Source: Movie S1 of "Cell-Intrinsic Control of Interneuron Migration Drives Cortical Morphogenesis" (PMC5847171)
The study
The authors remove the enzyme CCP1, a carboxypeptidase that trims glutamate chains from proteins, from newborn mouse forebrain interneurons (Ccp1 lox/lox crossed with Dlx5-6 Cre-GFP; "cKO") and test what it does in their migration.

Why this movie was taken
It is part of the basic comparison of wild-type (WT) and cKO cells. Pieces of medial ganglionic eminence (MGE) from E13.5 embryos were cultured for one day on an unlabelled feeder layer of cortical cells. Green is GFP in interneurons migrating away from the explant; it fills the cell and is not an activity sensor. Confocal imaging, 16-18 Z steps every 5 min, 5 h per genotype. The file appears to hold two clips shown one after the other, WT first and then cKO; this order is taken from the legend and frame count, as the first and last frames carry no label. No clock or scale bar is visible in those frames.

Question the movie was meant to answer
How do interneurons of each genotype move their cell bodies and extend or retract their processes over time, and do the genotypes differ?

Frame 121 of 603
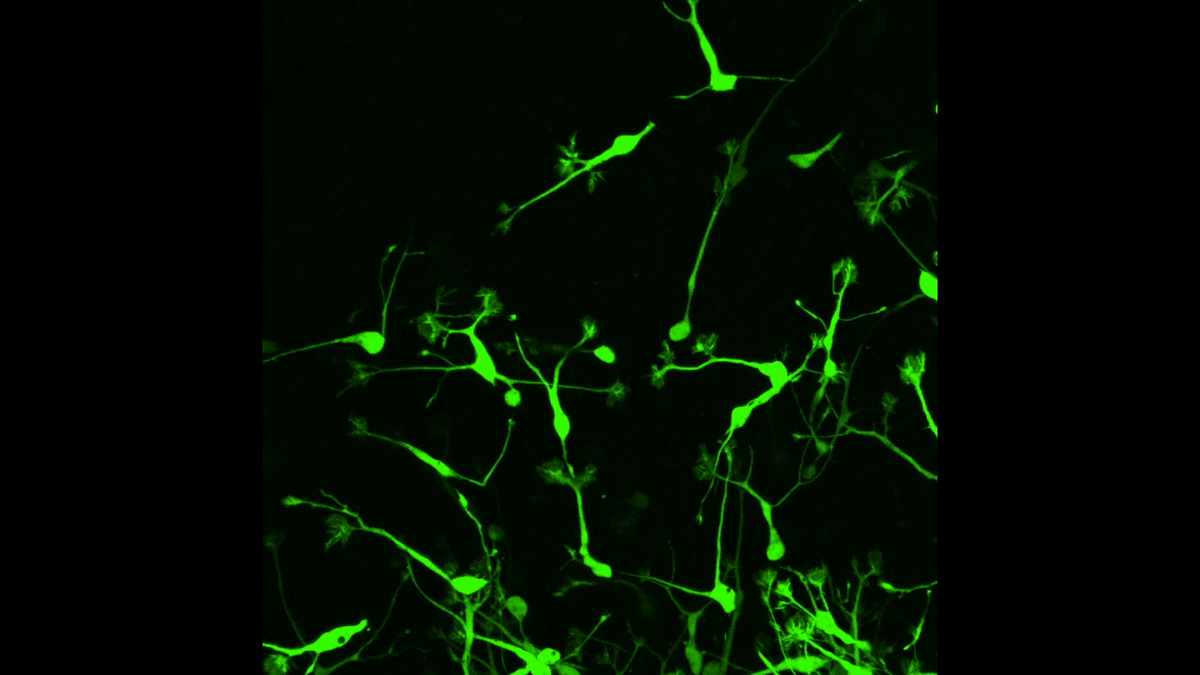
These are newborn WT cortical interneurons, as the clip's title card states, leaving an MGE explant and crawling over unlabelled cortical cells, which appear as dark space. Each neuron carries its nucleus in a compact soma and explores with a leading process whose branches end in growth cones. In such cells, other work shows that movement is saltatory: the leading process extends and branches, a swelling containing the centrosome and Golgi forms ahead of the nucleus, then actomyosin contraction behind the nucleus, with more limited microtubule-linked pulling, brings the soma forward [PMC4396449]. One branch is usually kept and the others withdrawn, which sets direction. CCP1 trims glutamates from tubulin and other proteins, so its loss could affect the tracks, the contractile machinery or both; the comparison asks whether nuclear jumps or process dynamics change.

The cells are already dispersed and polarized. Many have forked leading processes with frilled, spread growth cones, suggesting active exploration, and they point in varied directions, so there is no single shared heading. One rounded soma lies behind a forked process with a swelling a short way ahead, possibly the prelude to a nuclear jump. Crowding along one edge probably marks the explant side. A single frame cannot show which cells are moving or pausing.

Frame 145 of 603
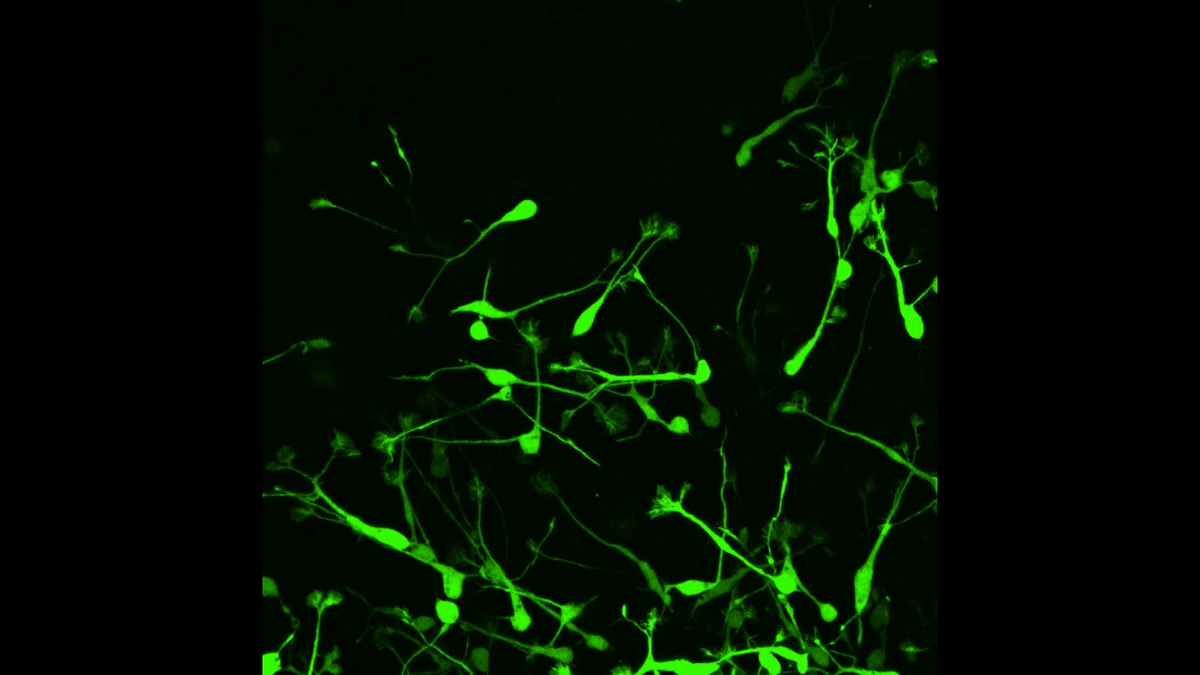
Several WT interneurons have jumped their nuclei over these 40 min, each on its own schedule. The cell with the swelling ahead of its soma supports the earlier guess: within 5 min its soma, moving nearly two soma lengths, sat where the swelling had been. It then waited at the fork for about 10 min while its second branch thinned and disappeared, jumped again by about the same distance along the remaining branch, and went on in smaller steps as the process ahead shortened.

The central forked neuron also shows a pause, then a jump. While its soma stayed put, one branch lengthened and thickened and the other stayed thin. The soma then elongated, moved along the thick branch and rounded up at the fork. The thin branch is still attached, so here branch preference precedes full retraction. A neighbour that had been pressed against it separated and now heads the other way with a new thick process, its earlier downward process no longer visible.

Another cell's soma also stretched before advancing, then rounded up, as its leading process splayed into slender branches. Stretching fits a nucleus pulled from ahead and squeezed from behind by actomyosin, though GFP fill cannot separate these forces.

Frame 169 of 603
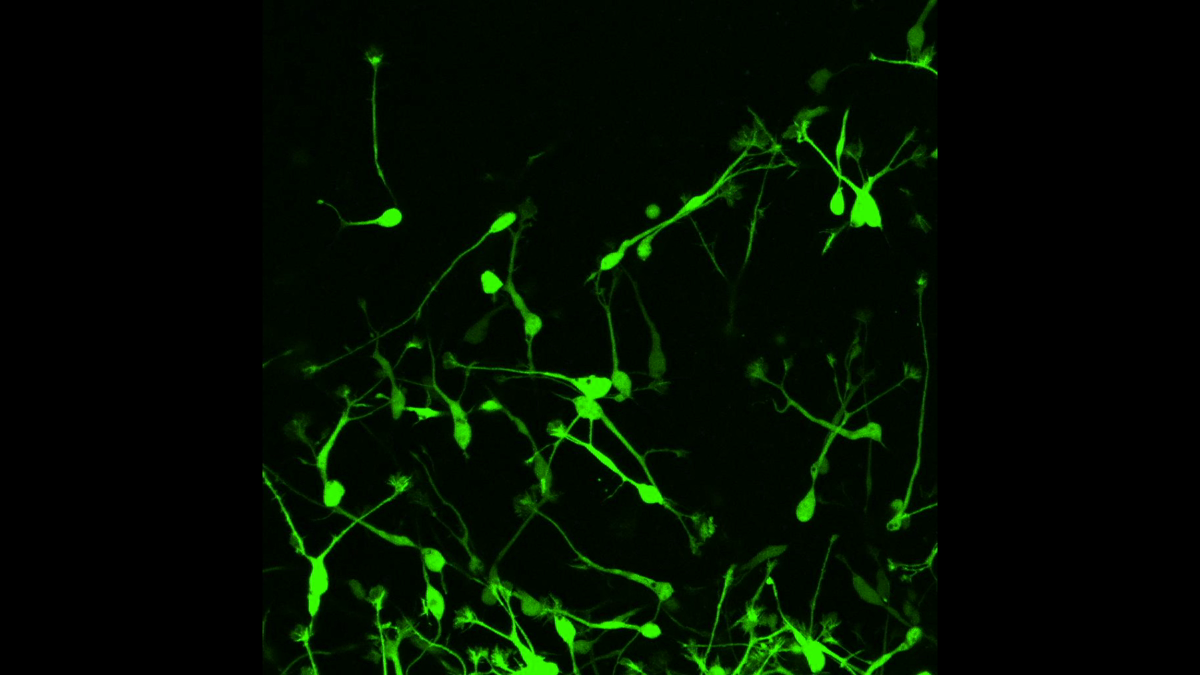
The neurons continue to cycle through pauses and nuclear jumps, and the central forked cell now completes its branch choice before moving on. The thin branch it had left at the fork became beaded, shortened to a stub and vanished within about 15 min while the soma waited there. As the stub disappeared, the soma leapt about two soma lengths along the thick process, stretched, and afterwards only crept. The order suggests that letting go of the unused branch, whose attachment now lay behind the nucleus, helped free it, with actomyosin contraction probably adding the push. Several other cells leapt in the same 5 min, but most did not, so I would not infer coordination.

The cell below advanced its growth cone steadily while its soma moved in bursts, so tip and nucleus are not locked together. Its short side branches appeared, then mostly withdrew.

Near the outer margin, a soma came into view at a fork. One branch then lengthened while the other shortened and curled, supporting branch selection continuing after nuclear arrival. Nearby, a rounded soma paused, stretched, then followed another neuron along nearly the same path, perhaps sharing its substrate.

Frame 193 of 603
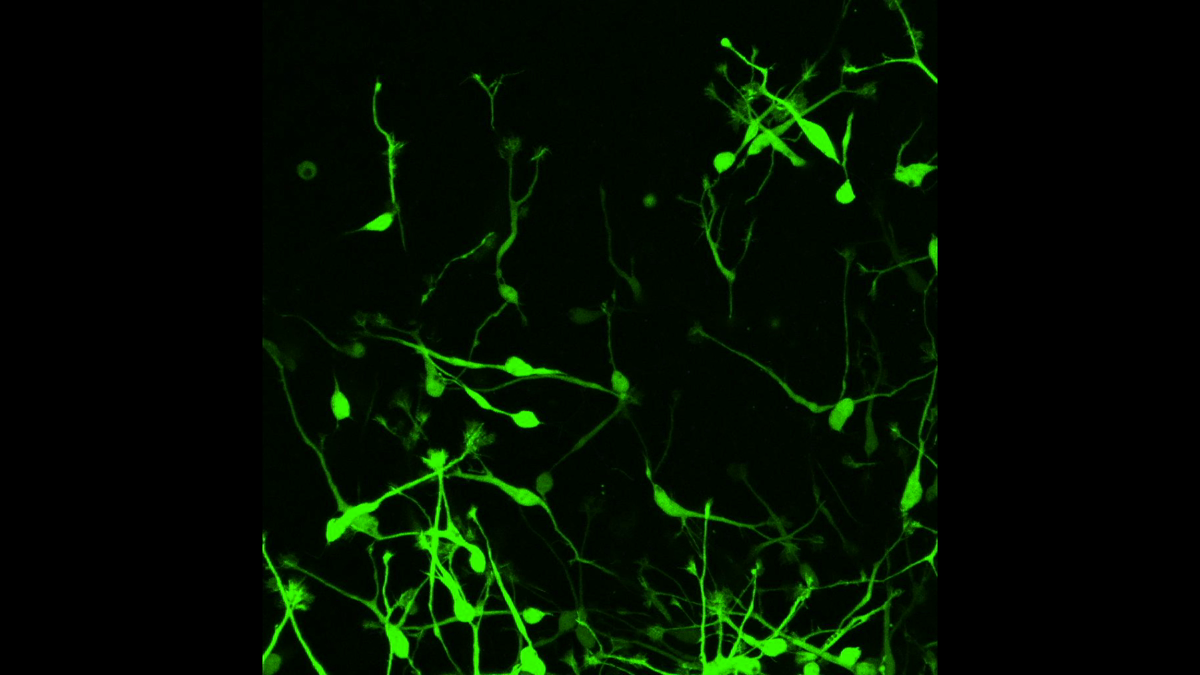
The neurons show two ways of coupling soma and tip. The bright central cell kept its soma still against its neighbour, then stretched, detached and slid up its thick leading process, whose tip kept extending. The cell just below advanced soma and growth cone together in smaller steps, so jumps and near-continuous translocation coexist, probably with different pulling and contraction timing.

Toward the explant side, a forked neuron brought its soma up to the fork and paused. One branch lengthened while the other thinned, shortened and vanished, again showing branch choice finishing after the nucleus arrives.

The isolated outer neuron extended its long process, which then became beaded, pulled back and thickened behind a new growth cone, with little soma movement: remodelling without translocation.

Followers on the shared path bunched, then separated, supporting a common substrate, while a neighbour travelled toward them. Exposures are evenly spaced at 5 min, so the several unrelated cells that leapt in the final step did so by chance or independently rather than because time was skipped.

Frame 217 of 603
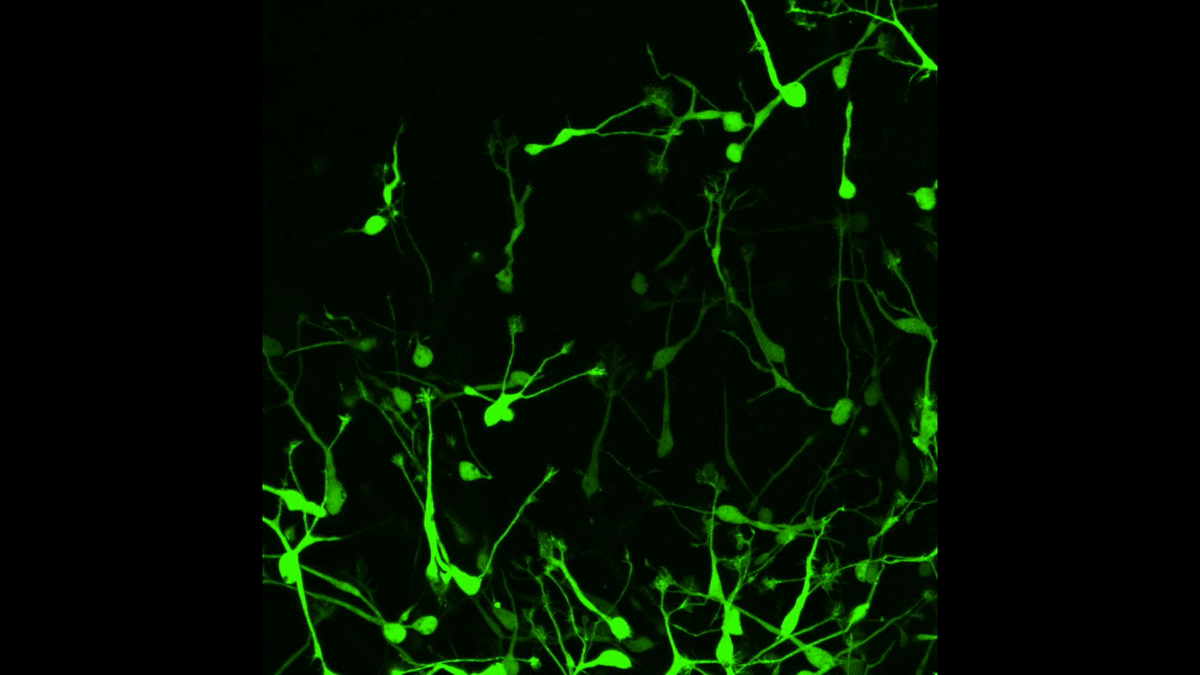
The neurons again separate two kinds of advance. The bright central neuron, the upper of two running side by side, kept its soma still, then leapt more than two soma lengths up its leading process within 5 min, stretched with only a short rear point, and afterwards took smaller steps. That is the jump expected when forward pull on the nucleus and rear actomyosin contraction coincide, though GFP fill shows neither force.

The bright neuron toward the explant instead moved in repeated steps of roughly a half to one and a half soma lengths and covered more ground over the interval than the jumper. Its growth cone reached a rounded neighbour and split into several slender branches, while the soma kept following. The process behind the fork shortened until the two somata touched. The neighbour's own process shrank to a short stub as it stayed nearly still, so direct contact did not visibly stop the arriving cell.

The isolated outer neuron still remodels without travelling: its process shortened and became kinked while its soma rounded up in place. Another round soma near the upper cluster also stayed put behind a persistent process, so having a leading process is not enough for nuclear movement.

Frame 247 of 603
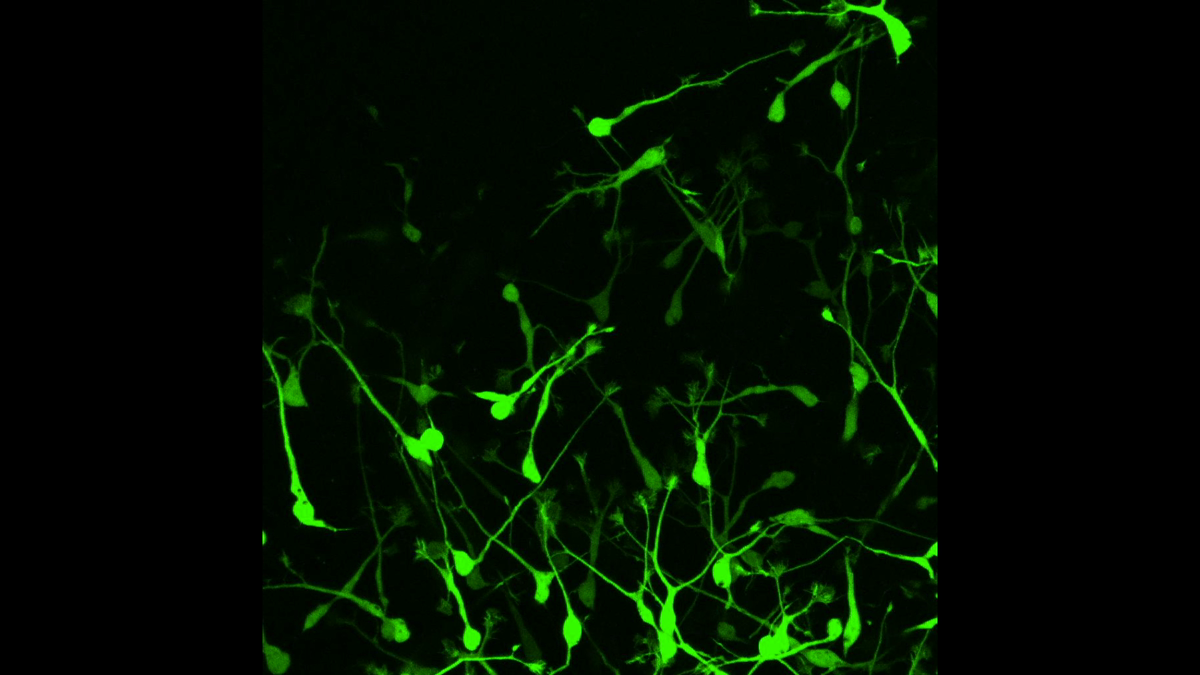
The neurons are using their leading processes in two phases, extension without nuclear movement and then nuclear advance. Two neurons whose somata lay side by side diverge. One first drove its growth cone up to a rounded neighbour. Its soma then stretched into a spindle, moved quickly up the process, slowed and rounded up as the process ahead thinned and shortened. Its companion's soma hardly moved while its growth cone kept advancing, so the process lengthened. That is probably a resting phase, with the tip exploring before forward pull and rear actomyosin contraction engage the nucleus.

Above them, the many-branched neuron withdrew its upward branch and kept those on one side, with little soma movement: here pruning preceded any nuclear advance. Another neuron crossed the companion's process while its forked tip explored, and its soma followed in uneven steps. Near the upper cluster, a soma waited and then jumped outward as a neighbour's growth cone extended the opposite way, so direction remains cell-specific.

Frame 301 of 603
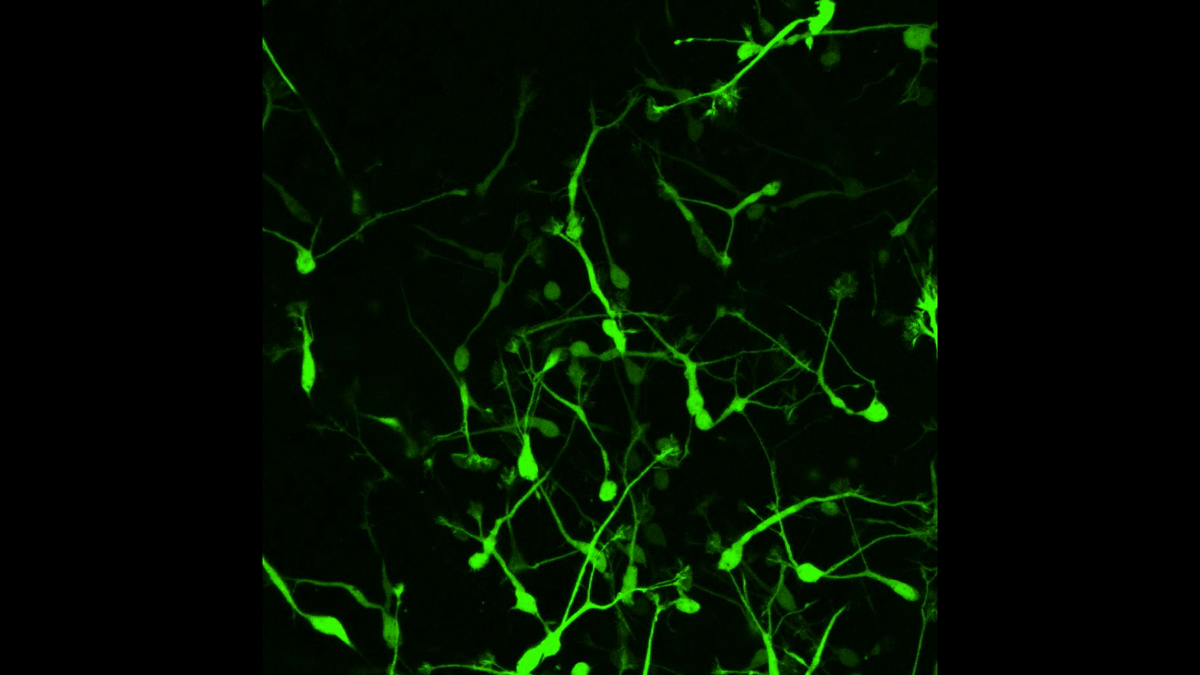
The neurons show the whole jump cycle here, and traceable cells run through to this last frame of the WT clip. A neuron that ends at the sparse margin first pushed its growth cone outward while its soma crept behind. A swelling then appeared just ahead of the soma, which leapt to it within 5 min, leaving a small bright fragment at its former rear, and kept advancing. It ended spindle-shaped behind a much shorter process. This order fits the centrosome/Golgi swelling moving ahead before the nucleus is pulled forward and squeezed from behind, though GFP identifies neither organelle nor force.

In the central pair, the leader paused while its tip extended, then its soma travelled quickly and slowed as the process forked. The follower made its own large jump, then only crept, and its growth cone now reaches the leader's rear; they may share a substrate.

The neuron once pressed against a rounded neighbour advanced to a fork, then nearly stopped and rounded up. Its outward-reaching branch lengthened while the opposite branch persists, so its direction is probably still unsettled.

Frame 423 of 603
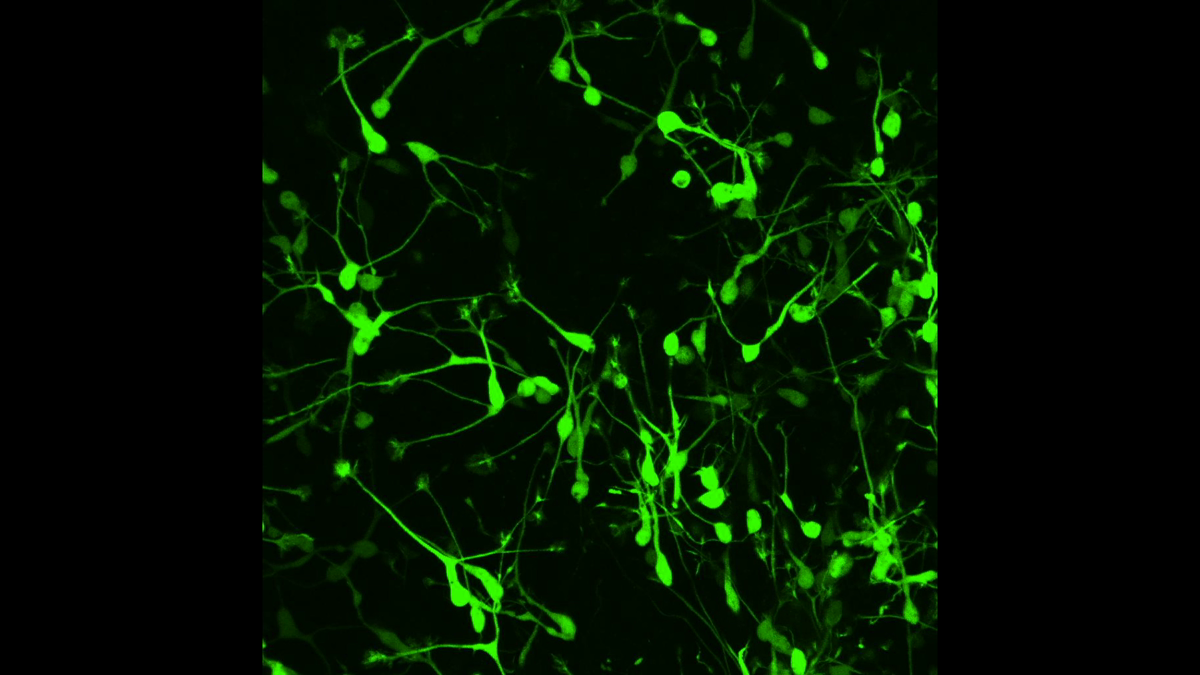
The interneurons now belong to a different culture: the second title card names it CCP1 cKO, and no cell can be matched to the earlier field. The field starts more crowded, with roughly 60 clearly detectable somata against about 36 at the start of the WT clip; that starting difference in arrangement and density is not in itself a genotype effect.

Losing CCP1 does not prevent these neurons from dispersing, polarizing or building branched leading processes. One spindle-shaped soma tapers into a straight process tipped by a frilled growth cone. Another process splits into several growth cones, and one rounded soma has a swelling just ahead of it, possibly a nuclear jump in preparation. Somata also gather in touching groups, and many crowd toward one side, perhaps nearest the explant.

The basic machinery is therefore present, so any defect probably lies in its timing or force. CCP1 substrates reported elsewhere include tubulin and myosin light-chain kinase, which promotes actomyosin contraction; pause length, jump size and branch lifetime are what to follow next. This single view shows none of them.

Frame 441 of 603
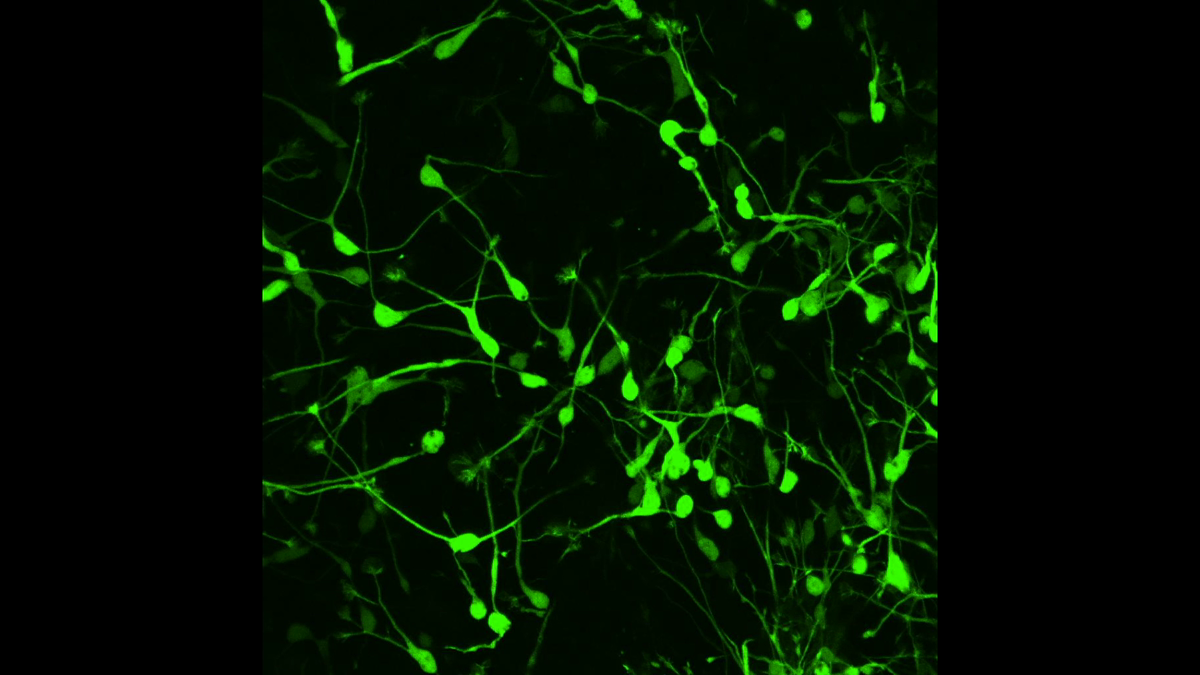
These cKO neurons still complete nuclear translocations, so losing CCP1 does not abolish forward pulling or rear contraction, though their coupling looks different from cell to cell. The spindle-shaped soma behind the frilled growth cone advanced through a run of modest steps, then slowed near where that growth cone had been, its process still extending ahead. Its neighbour also climbed in small steps. By contrast, a neuron heading the other way kept an elongated soma, leapt, then rounded up and almost stopped.

In the lower touching group, one soma moved quickly into its fork and broadened there, then mostly paused while opposite branches persisted; its companions stayed behind. In the upper cluster, one soma hardly moved as surrounding processes reorganized.

Shorter, more frequent steps could reflect altered actomyosin contraction, but WT cells also showed them, so these examples cannot establish a genotype difference without measured pauses and step lengths.

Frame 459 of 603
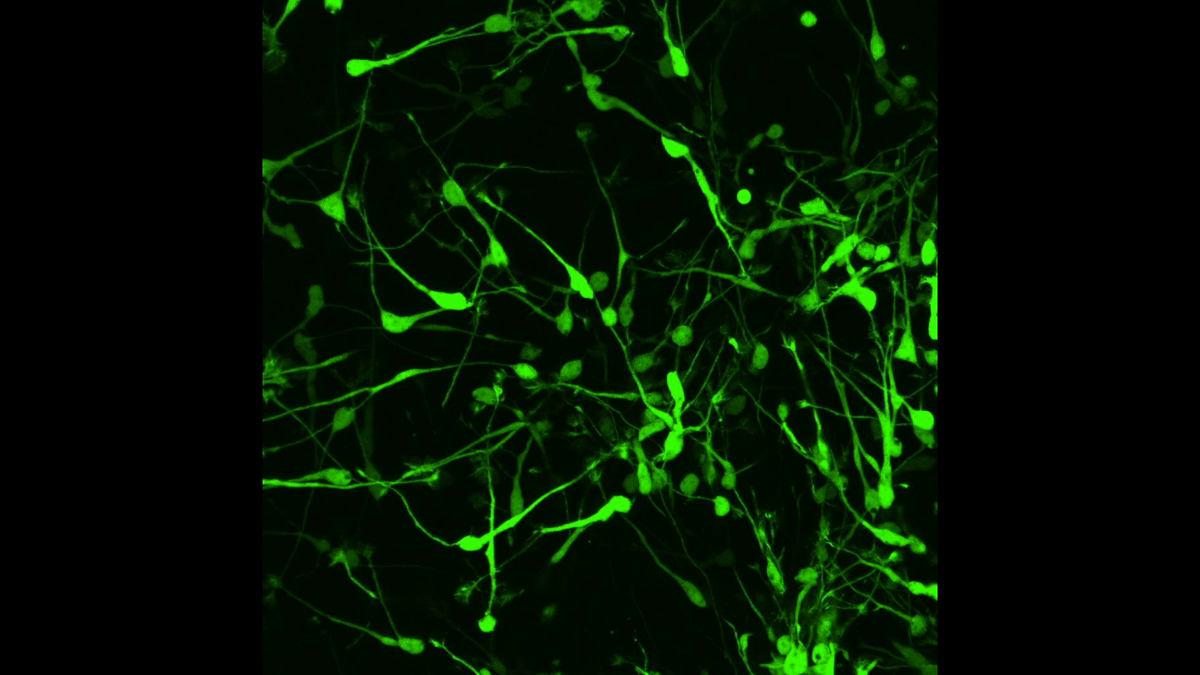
These cKO neurons still make large nuclear jumps between slow phases, so loss of CCP1 does not confine them to short, frequent steps. Just above the central cluster, one soma crept along its leading process, leapt, crept again, then made a still larger, stretched advance, its process extending well ahead. Forward pull and rear contraction therefore probably still coincide.

In the cluster, a soma pulled free of its neighbours along a thick process, then slowed as it rounded up while the tip moved only a little. A neuron approaching from above drove its process into the same group, and its elongated soma followed only slightly.

To the left, a spindle-shaped soma climbed to its fork, slowed and turned onto one side branch, so branch selection still steers the nucleus. Lower down, a rounded soma stayed put behind a persistent process. Near the upper cluster, a soma leapt away along its process at the start of the interval and left behind a bright sphere it had been touching. The sphere has no processes and stayed motionless, so it is possibly a dying cell or a shed fragment.

